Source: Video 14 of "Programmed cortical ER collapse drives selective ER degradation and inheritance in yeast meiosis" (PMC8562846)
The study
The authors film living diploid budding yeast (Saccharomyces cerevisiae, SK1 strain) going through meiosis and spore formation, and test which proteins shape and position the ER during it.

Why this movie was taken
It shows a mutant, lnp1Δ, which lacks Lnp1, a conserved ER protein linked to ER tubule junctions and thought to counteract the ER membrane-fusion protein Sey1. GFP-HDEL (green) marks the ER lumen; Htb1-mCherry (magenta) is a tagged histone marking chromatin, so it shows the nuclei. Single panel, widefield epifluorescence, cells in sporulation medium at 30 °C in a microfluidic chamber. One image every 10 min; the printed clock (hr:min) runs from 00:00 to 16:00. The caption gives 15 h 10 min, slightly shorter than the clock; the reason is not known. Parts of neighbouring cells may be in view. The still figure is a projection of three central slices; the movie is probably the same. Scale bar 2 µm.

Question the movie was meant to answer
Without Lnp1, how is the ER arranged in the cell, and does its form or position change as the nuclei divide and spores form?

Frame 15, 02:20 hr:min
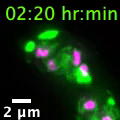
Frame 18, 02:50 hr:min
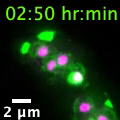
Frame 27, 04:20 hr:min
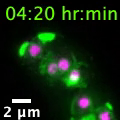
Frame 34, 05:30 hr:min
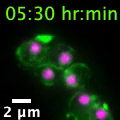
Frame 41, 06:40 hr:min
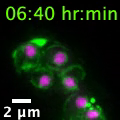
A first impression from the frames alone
A dense ER body thins into an arc as a spore's peripheral ER outline appears in the same place. Seen: the body is compact and bright until about 04:20. It spreads into a longer, dimmer arc by 05:00 and is a weak patch on the new GFP-HDEL outline around the outermost nucleus by 05:20-05:30. Its companion on the same cell edge stays bright, so bleaching or a general focus change does not explain the loss. Inference: in lnp1Δ a collapsed ER store may reopen into a thin network late in sporulation, perhaps because membrane demand or Sey1 activity changes, and a spore may inherit it. Known: Lnp1 is thought to oppose Sey1, so recovery of thin ER without Lnp1 would be informative. Alternatives are flattening of residual mother-cell ER between spore and wall, degradation, or movement out of the imaged slices.

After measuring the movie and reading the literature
A clumped ER body flattens, then mostly vanishes
In one yeast cell lacking Lnp1, one dense clump of ER beside a forming spore flattens into an arc at the cell edge over about 50 minutes and then mostly disappears within one 10-minute step, but a leftover stays at the edge to the end, and whether the spore took any of it in could not be tested.

What would settle this could not be run: the movie has no prospore membrane or vacuole marker, no full-depth stack and no photoconversion, and it is the paper's only lnp1Δ single mutant. Everything below is one body in one cell.

Cells without Lnp1 pack much ER into a few large bodies at the cortex. This cell has three. The first reader saw one spread into an arc and fade as a spore outline appeared there, and proposed that it reopens into thin ER that the spore inherits.

The event is real. From frame 28 to 31 the body lengthens (19.6 to 23.3 px), its peak drops from 244 to 195 and its summed green falls only about 11%. Then, in one 10-minute step, the bright arc falls from 15,986 to 4,081. Green over the neighbouring nucleus rises from 63 to 118 in that step, while total green around the spore is briefly unchanged, then about 13% lower (31 to 33 it goes from 61,195 to 56,048, 8% overall).

Three facts weaken inheritance. Two of three bodies drop in the same step, as a shift of spores or depth would give. The outline does not need a body: wild-type and reticulon-mutant spores form one without, and by eye spore 3 here does so at frame 30, although the automatic measure does not confirm that onset. And part of the body never merges: a compact spot stays at the cell edge to 16:00, slightly outside the rim in late frames. The upper body also elongates and breaks up two hours later.

I favour excluded mother-cell ER, flattened against the cell edge and later displaced and partly lost (about 60%). This follows the paper's statement, made about this movie, that the bodies stay cortical and are excluded. Spore growth as the flattening force is inferred; I did not measure it.

Several results go against this reading. Local green is conserved for one frame, as transfer would also give. The second body had already dipped and recovered at frames 29-30, and nuclei 3 and 4 partly return to an earlier spacing, so the shared drop may be a depth change. The upper body also shrinks slowly over the same frames. The remnant's offset from the rim is near the resolution. Blurring rejects plain defocus by a modest margin, but the arc does not return when the nucleus sharpens.

Transfer into the spore keeps about one chance in ten. Fig. 3C ends before the event, so the late fate of these bodies is unreported in what I read; the new part is small. Photoconversion with a membrane marker remains the right test.

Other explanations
1. Reopening into thin ER inherited by the spore (about 12%). For: local green kept at frame 32 (61,195 -> 64,715) while nuclear-region green nearly doubles; timing matches the outline. Against: by eye, spore 3, with no adjacent body, shows an arc at frame 30 while the body is still bright, but the automatic measure does not confirm this onset (prominence 14, 11, 13 at frames 30-32 against 16, 12, 15 for spore 1). Outline brightness later is similar (80 and 73 at frame 34; 89 and 76 at 36, spore 1 slightly brighter). WT and reticulon-mutant spores form outlines without bodies. A remnant persists.
2. Shift or rotation in depth out of the three-slice projection as the sole cause (about 18%). For: nuclear blip and green over the nucleus at 32, simultaneous drop of the second body and its earlier dip. Against: the arc does not return at 33; upper body falls only slightly in that step.
3. Degradation at mother vacuole lysis as the sole cause (about 10%). For: WT excluded ER tethers disappear at lysis (Ist2 in V10); a neighbour cell's body also goes from 32 px to 0 at frames 35-39. Against: upper body and remnant last for hours; no vacuole marker.
4. Bleaching, clipping or duplicate frames: excluded as the main cause.

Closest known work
Nearest, opened: PMC8562846 (source). Same cell; bodies reported as cortical and excluded; WT spore ER re-forms from inherited collapsed ER. Left as new: only that one such body flattens and then drops sharply late, leaving a remnant. 
PMC6711709 (passages opened): excluded nuclear material is eliminated with vacuolar lysis; different cargo, no lnp1Δ in the passages. 
PMC13720134 (passages opened): ER autophagy and rejuvenation; my word search gave no lnp1Δ bodies. 
Found, not opened: PMC10679814 (Lnp1p inhibits Sey1p-dependent fusion in vitro); PMC7264229 (fission yeast Lem2/Lnp1); PMC10890087 (prospore membrane closure review).

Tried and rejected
Budget of body loss against outline gain: cannot decide, since defocus and transfer both conserve local green and the body is clipped before frame 28. Circle fits for outlines were unstable and are not used. Outline brightness with and without a body has low prominence and does not fix onset times. Blur simulation argues against plain defocus by a modest margin only. Remnant-to-rim offset is close to the resolution and partly circular. Bleaching rejected because the upper body stays bright. Searches for lnp1Δ body dispersal found only the source paper.

